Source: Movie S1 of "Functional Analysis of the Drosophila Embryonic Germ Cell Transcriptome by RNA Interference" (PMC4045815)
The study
The authors inject double-stranded RNA into syncytial Drosophila embryos to silence, one by one, 502 genes whose transcripts are found in the embryonic germ line, and follow the germ cells by live imaging. Injection silences a gene in both germ line and soma.

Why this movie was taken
It shows examples from the primary screen. Four embryos are stacked, labelled from top to bottom: wild type (in the matching figure, a buffer-injected control), CG8116 RNAi, pbl (pebble, a RhoGEF) RNAi and neur RNAi. Embryos express Moesin:EGFP in the germ line (shown in grey). The paper does not say what the other, diffuse glow is. The matching figure gives dorsal views, anterior to the left. Widefield fluorescence, 5X objective, 25°C, one image every 10 min; screen imaging began at about stage 9 (4 h after egg laying). The printed clock runs from 0.0 to 8.8 h. Scale bar stated as 50 µm (it looks short for the embryo size, so treat with caution).

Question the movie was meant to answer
Where are the germ cells over time in each embryo, and do the RNAi embryos differ from the control?

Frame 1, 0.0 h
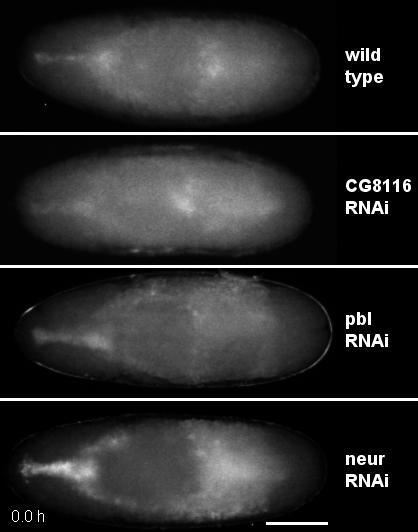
Drosophila primordial germ cells form at the posterior pole, and gastrulation carries them inside in the pocket of the posterior midgut. In normal embryos they then crawl through the midgut wall, move over its surface into the mesoderm, split into left and right groups and join somatic gonadal precursors, which compact around them into two gonads. Somatic tissues supply both the route and the guidance cues. Because the injected RNA silences each gene in soma and germ line alike, a misplaced germ cell could reflect a fault in the cell itself or in its surroundings. pbl is needed for cytokinesis and mesoderm spreading, and neur for Notch signalling, so somatic causes are plausible for both.

The embryos should now be near stage 9, with the germ band extended and the germ cells in or just leaving the midgut pocket. All four hold a bright midline region behind mid-length, where that pocket should lie. In the wild-type and CG8116 embryos it is a patch that probably includes the clustered germ cells. In neur it is a broad, strong wedge of glow and in pbl a weaker patch off the midline, so clustered germ cells could be hidden there and the few bright specks cannot be called dispersed. An anterior midline streak and a broad glow, probably yolk autofluorescence, are also shared. No migration defect can be judged yet.

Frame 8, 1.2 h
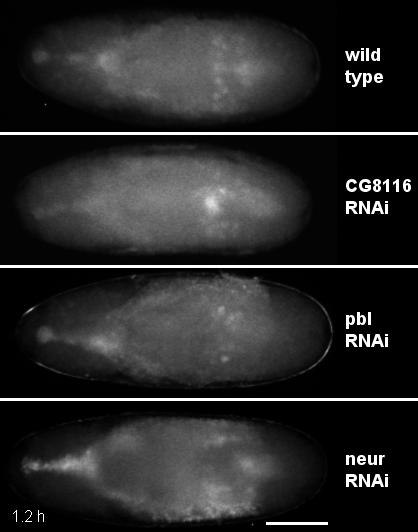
Wild-type germ cells are leaving the midgut pocket and spreading out, as expected around stages 10 to 11. The midline patch breaks up from about 0.3 h, and by 1.0 h separate Moesin:EGFP spots form a transverse arc that reaches both sides but still includes cells near the midline, so sorting into left and right groups has begun without being complete. In other work, repulsive Wunen phosphatases in the nerve cord help drive this sorting [PMC12752509]. A diffuse midline glow separates from the arc and lies behind it, so the first patch probably included gut or yolk signal as well as germ cells.

CG8116 germ cells separate less: a few spots appear to the sides, but most signal stays in one compact midline mass. This could mean failed exit or dispersal, or merely delay. The mass moves toward the posterior, probably carried by the gut.

The pbl embryo now shows a few germ cells, unevenly split between the sides, so bilateral movement is at least partly possible. In neur, the posterior midline glow shrinks backward and blurred lateral patches emerge, but bright background prevents confident assignment to germ cells.

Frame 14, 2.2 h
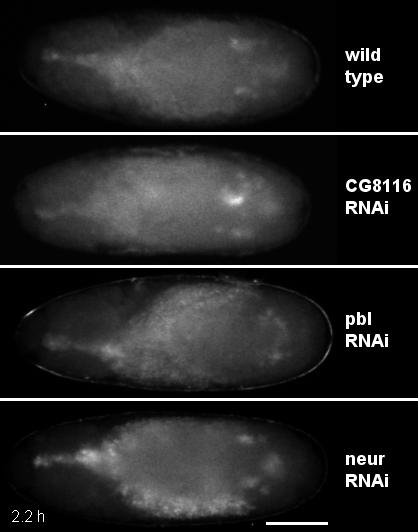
Wild-type germ cells are gathering into two lateral groups as the tissue around them shifts toward the posterior, consistent with the start of germ band retraction. Spots linger near the midline until about 1.8 h, and by 2.2 h each side holds a tighter Moesin:EGFP cluster, probably through association with somatic gonadal precursors, which are not labelled here. Posterior shifts in all four embryos suggest that tissue movement carries the cells, in addition to any crawling.

CG8116 RNAi germ cells now lie on both sides too, so exit and sorting are not blocked outright. Yet the brightest mass stays near the midline and moves back with the lateral groups, suggesting that many cells are retained in or on the midgut; delay remains possible.

The pbl germ cells shift furthest back, and the two small groups become a faint posterior arc, part of which may be gut. In neur, the lateral patches sharpen into compact clusters on both sides, making germ cell identity more likely than it seemed earlier. Its diffuse midline patch lies behind the clusters, as does a fainter one in wild type, so it is more likely gut or yolk signal than retained germ cells.

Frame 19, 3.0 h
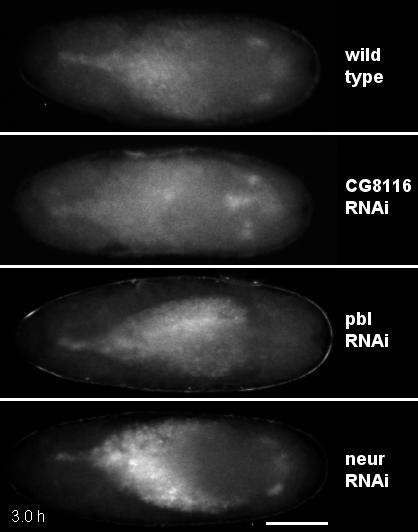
Germ band retraction is now clear, and wild-type germ cells ride back with the mesoderm as two compact, roughly symmetric clusters. They move steadily toward the posterior but stay well apart, so transport by tissue probably outweighs individual crawling. In all four embryos, most strongly in pbl and neur, granular glow fills in from the anterior behind the departing tissue, probably yolk uncovered beneath the thin amnioserosa. The pbl embryo has the sharpest, most posterior front, so retraction there looks furthest along.

CG8116 germ cells now form three groups. The lateral ones tighten and shift back while the midline mass barely moves and dims to about half its contrast, so it no longer travels with them. This strengthens the idea that the midline cells are attached to different tissue, perhaps midgut.

The pbl clusters are distinct at 2.5 h but almost gone by 3.0 h; being carried deeper or out of focus is as plausible as loss. In neur, two spots on one side merge into a bright cluster while the opposite group and the midline patch fade.

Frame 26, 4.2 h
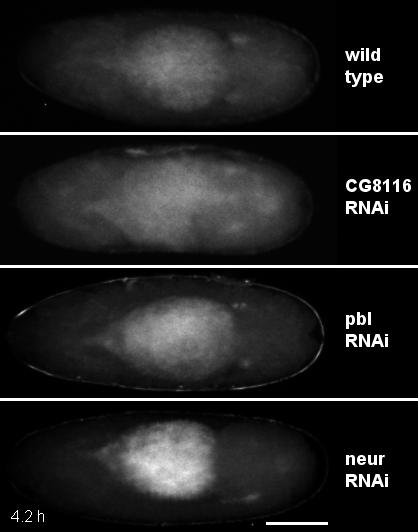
Germ band retraction is nearing completion, and the germ cells' path reverses. Wild-type clusters hold near the posterior bend until about 3.3 h, then move forward by 3.7 h and nearly stop. The simplest explanation is that the mesoderm carrying them rounds the posterior end and continues forward along the flanks toward the gonad-forming segments; in other work germ cells also crawl forward among the gonadal precursors [PMC12752509], so some of the shift may be their own. Both clusters dim during the turn, probably as they sink deeper; one is bright again by 4.2 h while the other returns only faintly. The presumed yolk gathers into a rounded central mass in wild type, pbl and neur, consistent with retraction behind it and tissue closing in from the sides.

The pbl germ cells reappear as small groups on both sides just behind the yolk, so the earlier fading was not loss; their number still looks low. One neur cluster moves forward and stretches into a streak, suggesting incomplete compaction, while its partner is barely detectable. CG8116 lateral groups also move forward. Its midline mass splits by 3.5 h, and the larger part shifts forward and dims into the posterior margin of the yolk glow by 4.2 h. Death, burial and masking cannot be distinguished here.

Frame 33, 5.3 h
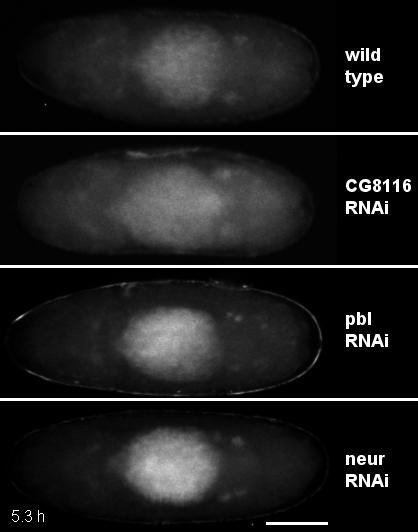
Germ cells have largely stopped travelling with the mesoderm and sit where gonads should form, so this is probably the coalescence phase, around stage 13. Both wild-type clusters stay almost fixed just behind the yolk, and the fainter one brightens to match its partner by 4.5 h, which supports depth rather than loss. The yolk becomes rounder and loses its anterior tail in wild type, pbl and neur, probably through midgut enclosure and the start of dorsal closure; CG8116 reaches this shape later and keeps a posterior midline point where its midline cells were last seen.

CG8116 lateral groups edge forward to a similar level, but one grows faint. In pbl, one side has a pair of spots that merge and separate again without compacting, and from about 4.8 h another spot appears well behind them; the other side fades to faint, spread spots. Few germ cells or weak somatic gathering could explain this.

The missing neur partner emerges by 4.7 h, so it had been hidden. The opposite streak moves forward and dims into separate spots, suggesting poor compaction there, though the yolk's sideways shift hints that the embryo rolled slightly.

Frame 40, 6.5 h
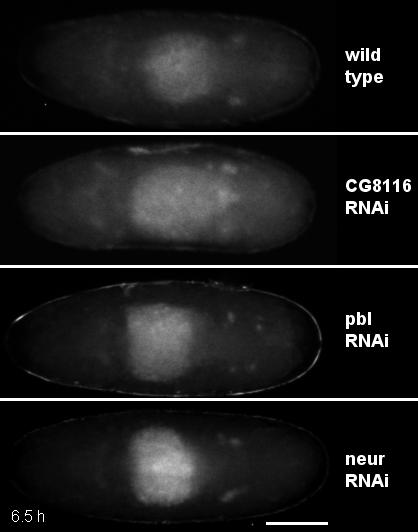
Wild-type germ cells are now held at the gonad sites: both compact clusters keep their place behind the yolk, so long-range movement has ended and coalescence probably continues within them. The yolk shortens along the body axis in all four embryos, most in neur, and gains a flat anterior edge in the RNAi embryos, most sharply in pbl from about 5.7 h. This probably reflects the midgut enclosing it as dorsal closure proceeds.

In CG8116, a bright midline group re-emerges at the yolk's posterior edge from about 6.0 h, between the lateral clusters. If these are the earlier midline cells, burial or masking is likelier than death, and lasting retention in or near the gut is likelier than delay.

The pbl germ cells show as separate spots on both sides. The anterior pair draws together, but others stay well behind it, so gathering remains incomplete. The neur germ cells form a loose pair on one side and a persistent streak on the other, which weakens rolling as its sole cause and suggests poor compaction.

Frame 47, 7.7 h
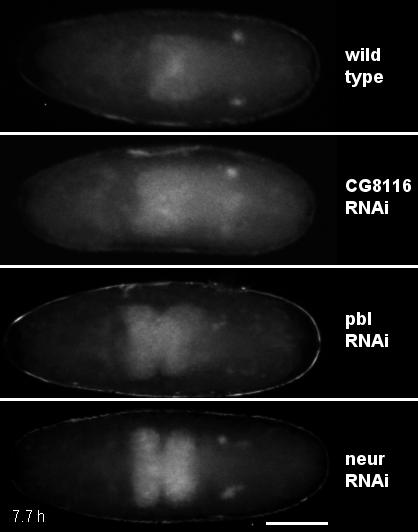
The midgut, having enclosed the yolk, begins to constrict into chambers, placing the embryos around stage 15. In neur, a notch appears on one flank by 7.3 h and on the other by 7.5 h, nearly splitting the yolk by 7.7 h; pbl follows at 7.5 to 7.7 h. In other work, visceral muscle drives this pinching [PMC9275821], so both probably retain working gut muscle. Wild-type and CG8116 yolk squares off without clear division, perhaps reflecting timing or viewing depth.

Wild-type germ cells stay at the gonad sites while their clusters become smaller and brighter, consistent with gonad compaction. One CG8116 lateral cluster also rounds up, so its germ cells can coalesce, while the midline group dims and drifts slowly back but persists, supporting retention near the gut.

The pbl anterior pair merges by 6.7 h, then stretches into a short chain, while the trailing cells on that side become barely visible; depth or loss could explain this. On the opposite side a row of small separate spots persists, so germ cells there survive without gathering. In neur, one side condenses into a spot with a faint straggler, while the other stays irregular and elongated, so compaction remains uneven.

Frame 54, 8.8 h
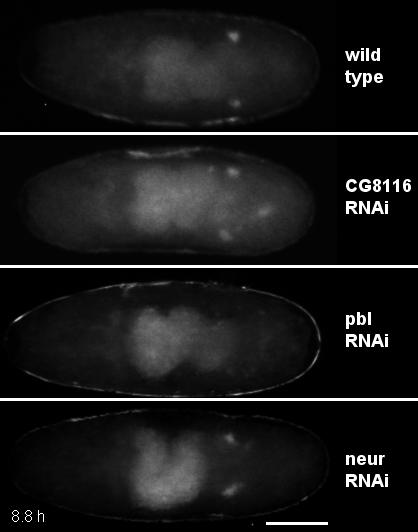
The midgut keeps reshaping while wild-type germ cells stay as two compact clusters at the gonad sites. Wild-type yolk gains a dimmer posterior lobe from about 8.3 h, so its gut chambers probably form later than in pbl or neur. The pbl yolk becomes multilobed. In neur, the groove spans the gut until 8.0 h but cuts in from only one flank by 8.3 h, perhaps because the gut twists or the constriction relaxes.

CG8116 germ cells end in three places. The second lateral cluster sharpens by 8.8 h, so both sides can gather cells. The dim midline signal shifts steadily backward from about 8.0 h and sharpens from 8.7 h into a group further posterior than before. This nearly continuous path suggests that the same midline cells are carried by shifting gut, supporting failed exit by a subset.

The last bright pbl group fades into the glow of a gut lobe after 8.2 h, leaving no visible compact gonad. Faint separate spots remain on both sides until the end, so some germ cells probably survive ungathered; for the faded group, loss, depth and masking remain inseparable. Both neur groups persist but stay irregular, one of them about twice as long as wide while wild-type clusters are nearly round, favouring poor compaction over failed migration, with a somatic or germ-line cause unresolved.

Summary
Drosophila germ cells reach the gonads by crawling, being carried by moving tissue, and gathering with somatic partners; only the germ cells are labelled here. In wild type, the midline patch in the midgut region breaks up from about 0.3 h, and by 1.0 h germ cells form an arc across the midline. By 2.2 h they form two lateral clusters. Germ band retraction probably carries these backward until about 3.3 h, then forward by 3.7 h as mesoderm rounds the posterior end. From 4.2 h they hold their place behind the yolk, and by 8.8 h they are compact spots at the expected gonad sites. The presumed yolk rounds up, is probably enclosed by midgut, and becomes lobed late.

CG8116 germ cells also form two lateral clusters, but others stay near the midline. The pbl embryo shows few, scattered cells and ends with faint separate spots but no visible compact gonad. The neur germ cells reach both sides but remain irregular.

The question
The movie answers this partly. Wild-type positions are clear: two lateral groups at 2.2 h, two compact clusters at 8.8 h. CG8116 differs most convincingly, with extra midline germ cells at 2.2, 6.5 and 8.8 h, suggesting that a subset fails to leave the gut. The pbl embryo has few, loosely spaced cells at 4.2 and 6.5 h and no clear cluster at 8.8 h. The neur embryo has bilateral groups at 6.5 and 8.8 h, less compact than wild type: one is about twice as long as wide and the other keeps a straggler, so coalescence looks more affected than migration. The diffuse midline patch in neur has a fainter counterpart in wild type and need not be germ cells. One embryo per condition, limited depth and germ-line and somatic silencing leave penetrance, cell loss and cause unresolved.

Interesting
CG8116 germ cells behave as two populations. The midline mass parts from the lateral groups by 3.0 h, moves forward into the yolk's posterior margin by 4.2 h, re-emerges there from 6.0 h and drifts back until 8.8 h. Gut retention is likely; continuity is uncertain only while the yolk glow hides it. Photoconverting midline cells beside a gut marker, then silencing CG8116 in each tissue separately, would test this.

The pbl germ cells look scarce before gonad assembly, already at 1.2 h and again at 4.2 h. Impaired division, early loss or dim signal could explain this, so poor compaction may be secondary. Confidence is low to moderate; confocal counts with a germ-cell nuclear marker and a death reporter would separate these.

Midgut constriction appears at 7.3 to 7.7 h in neur and pbl but from about 8.3 h in wild type, and the neur groove becomes one-sided. Staging, viewing depth or altered gut muscle could explain this. Confidence is low; imaging many age-matched embryos with a visceral muscle marker would test it.

